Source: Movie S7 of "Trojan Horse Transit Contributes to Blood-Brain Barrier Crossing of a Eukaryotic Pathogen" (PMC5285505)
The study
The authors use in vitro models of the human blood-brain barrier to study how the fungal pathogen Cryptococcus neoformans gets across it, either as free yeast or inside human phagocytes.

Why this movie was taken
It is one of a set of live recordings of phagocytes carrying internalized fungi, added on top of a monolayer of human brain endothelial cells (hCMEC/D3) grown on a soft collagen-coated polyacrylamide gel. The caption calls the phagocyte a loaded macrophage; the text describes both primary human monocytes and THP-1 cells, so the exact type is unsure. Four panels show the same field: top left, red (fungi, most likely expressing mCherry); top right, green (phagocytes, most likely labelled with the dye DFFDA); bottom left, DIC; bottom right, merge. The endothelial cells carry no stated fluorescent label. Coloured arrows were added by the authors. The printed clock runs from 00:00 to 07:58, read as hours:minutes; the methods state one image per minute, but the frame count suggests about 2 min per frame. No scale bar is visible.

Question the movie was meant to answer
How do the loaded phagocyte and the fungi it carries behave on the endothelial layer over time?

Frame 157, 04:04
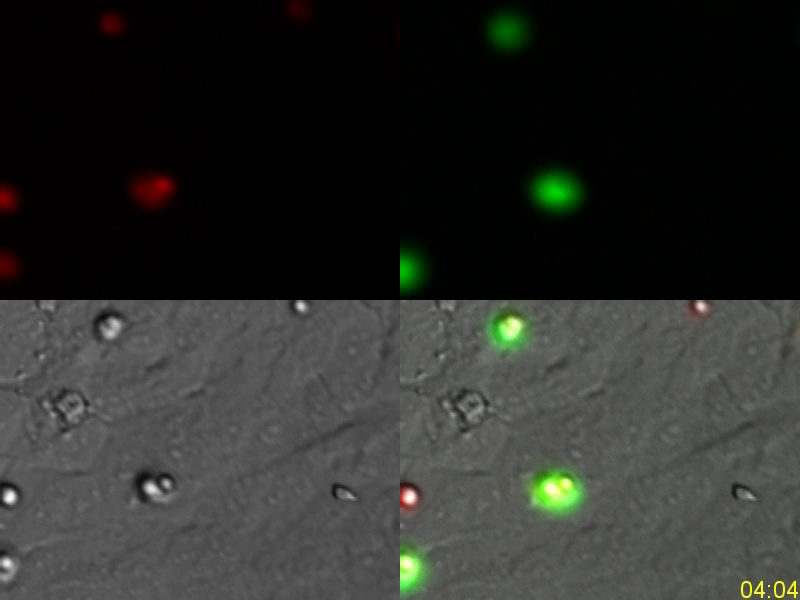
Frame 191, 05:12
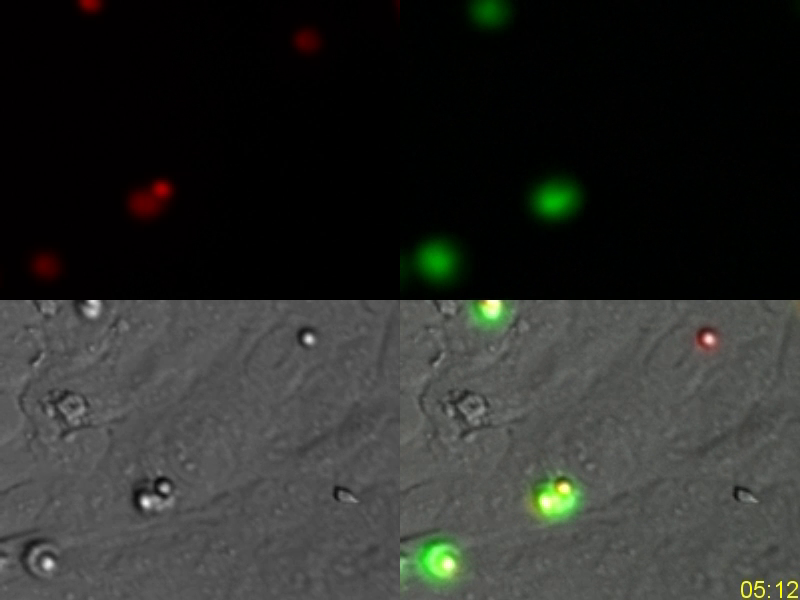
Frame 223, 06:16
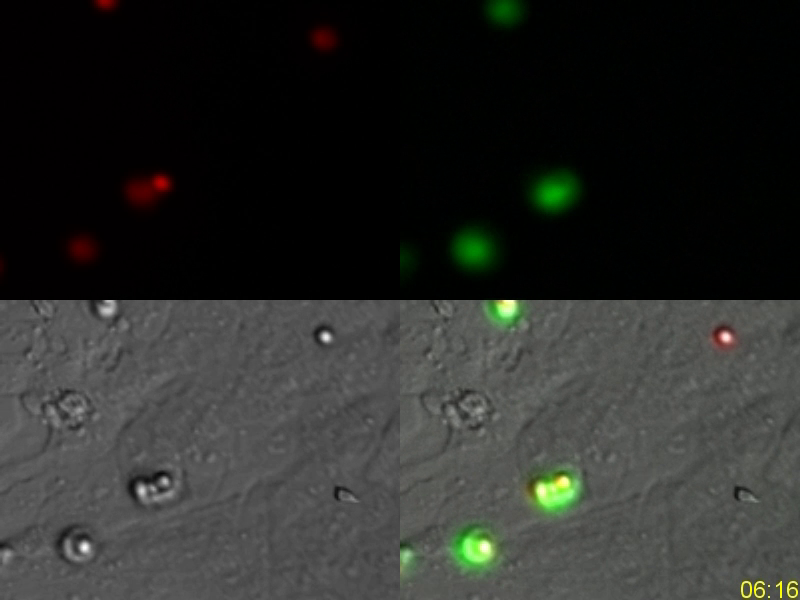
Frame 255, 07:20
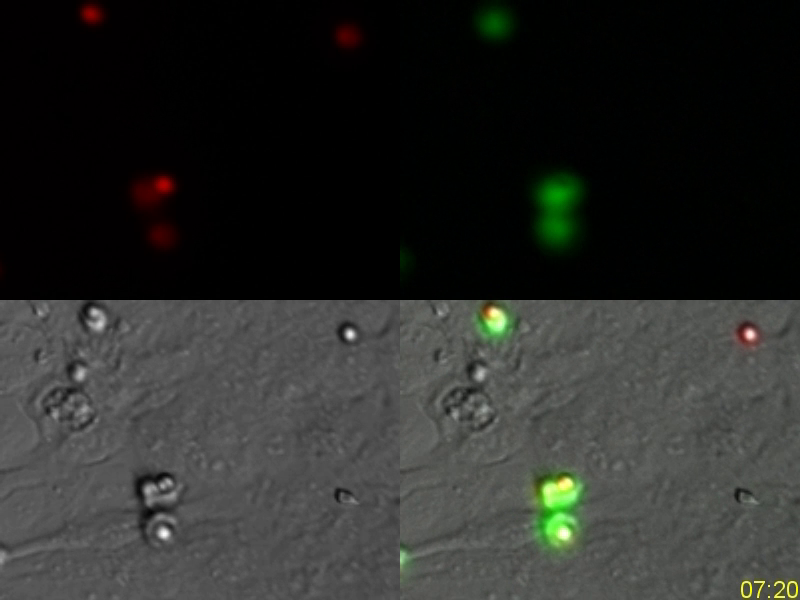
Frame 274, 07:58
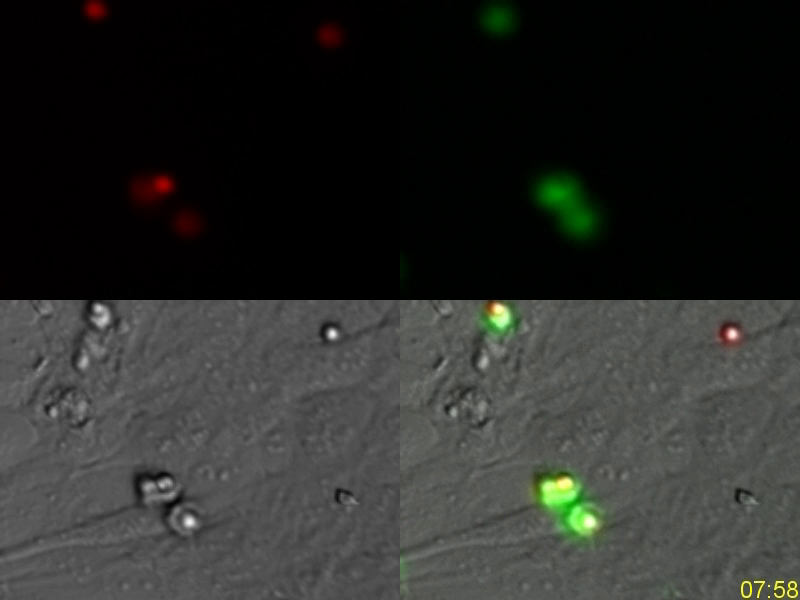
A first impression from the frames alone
Abrupt blebbing and collapse of an unlabelled part of the layer. Seen: DIC is nearly flat there at 06:40. By 06:54 a small refractile body has appeared, and the notes place the blebbing at about 06:48. It carries no obvious mCherry or DFFDA. Inference: an endothelial cell or thin process is dying, contracting or detaching, which could open the barrier locally beside a loaded phagocyte without any transmigration. It is unclear whether the phagocyte or free fungal products contribute.

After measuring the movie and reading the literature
Thin patch blisters and collapses beside a phagocyte
Once in this movie a flat, unlabelled patch next to a fungus-loaded immune cell suddenly blisters and within about four minutes shrinks to a small bright lump, probably a thin sheet of an unhealthy cell letting go, with no visible hole in the layer.

What cannot be tested comes first: nothing in these files labels death, endothelial cells, junctions or leak, and there is no movie without phagocytes. Cause and barrier effect are therefore open, and all that follows concerns one event.

The event is real. Between the granular cell and the upper phagocyte the layer is quiet for over three hours, then its DIC texture doubles in a single frame at 06:48 and never returns, while four control regions hold nearly steady. A faint precursor is present one frame earlier. Blebs spread over about 60 pixels, and a dark edge appears on the left, reaching down to the granular cell. Two frames later that edge has moved 26 pixels inward, the rough area has shrunk by a third, and a bright lump is left. Neither fluorescent label changes there.

The best reading is a thin sheet that blistered in place and contracted. The granular cell beside it changes at the same moment, more than in any of 90 earlier comparisons, and keeps its new form. It was already vesicular when the movie began. A failing process of an unhealthy cell is thus the plain explanation, at about 60%. That the sheet is endothelial, dying, or joined to that cell is inferred. The lump is about as large as a yeast halo, so death of a whole cell is not shown.

Several results pull the other way. The ridge on the right side stayed put, so only part of the patch contracted. The upper phagocyte and a distant free yeast both jumped one frame before, which hints at a passing disturbance, and debris does drift through sister movies. A landed scrap remains possible at about 25%; nothing was seen approaching from the sides, but that test had no convincing positive control.

The suggested opening of the barrier is not supported: no bare gap appears, although the texture test was uncalibrated. A role for the phagocyte or fungi rests on proximity alone. The event has no clear repeat in five other movies; one bleb on a process in S6 is loosely similar and scored slightly higher in my scan.

The source paper does not mention it, and no figure shows S7. Contraction and detachment of dying cells in pathogen-free brain endothelial layers are already counted from time-lapse movies (PMC5543552), and infected endothelium has been called early apoptotic in fixed material (PMC12926436). What is left as new is one caught example beside a loaded phagocyte: real, ordinary, and of low interest without labels and rates.

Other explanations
(1) Drifting membrane debris landed or snagged and folded: about 25%. For: fibres and bodies drift through S2, S3 and S6; the one-frame jump of a free yeast and the phagocyte at 238; no repeat. Against: side boxes left and right showed nothing outside their baseline at 236-238 and the granular cell changed lastingly. The approach test is weak: it could not cover the phagocyte and granular-cell sides, its intended positive control (yeast at the left edge) did not clearly exceed baseline, and sampling is 2 min. (2) Dye-free part or residue of the upper phagocyte: about 8%. Against: green stays at background; lump-to-phagocyte distance varies 49-67 px. (3) Caused by the loaded phagocyte or fungi: about 5%; only proximity speaks for it, 1 event, no control. (4) Imaging artefact: under 2%, control tiles steady.

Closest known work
Nearest opened: PMC5543552, time-lapse of human brain endothelial monolayers without pathogen, where apoptosis and loss are counted from pronounced contraction and detachment over 20-40 min (1-3 frames), at a high rate in static culture. Same: sudden contraction in a static layer. Left as new: only that one partial, few-minute collapse was caught beside a loaded phagocyte. PMC12926436 (passages opened): fixed Cryptococcus-infected brain endothelial cells described as early apoptotic with nuclear fragmentation by 18 h; differs in being fixed and without phagocytes. PMC3328471: opened, no match for 'time-lapse'. Not opened, abstract openings only: PMC4490561, beaded fragmentation of apoptotic monocytes; PMC7339229, drug-induced endothelial blebbing.

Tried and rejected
Phagocyte recoil as evidence of a tether: rejected, a distant yeast jumped too. Optic flow: control motion was nearly as large (0.62-0.80 px against 0.87), uninformative. Gap by loss of texture: no convincing fall. Event scan: S7 event found at score 1.46, only third in its own movie behind an author arrow and a moving yeast; higher scores in S3 and S6 were fibres, drift, a phagocyte and the S6 dot. The scan skips tiles with fluorescence, and S4-S6 were scanned in merged colour without calibration, so silence there is weak. Approach test positive control: inconclusive. Keyword search of the source paper failed on terms that are present, so I read by offset.

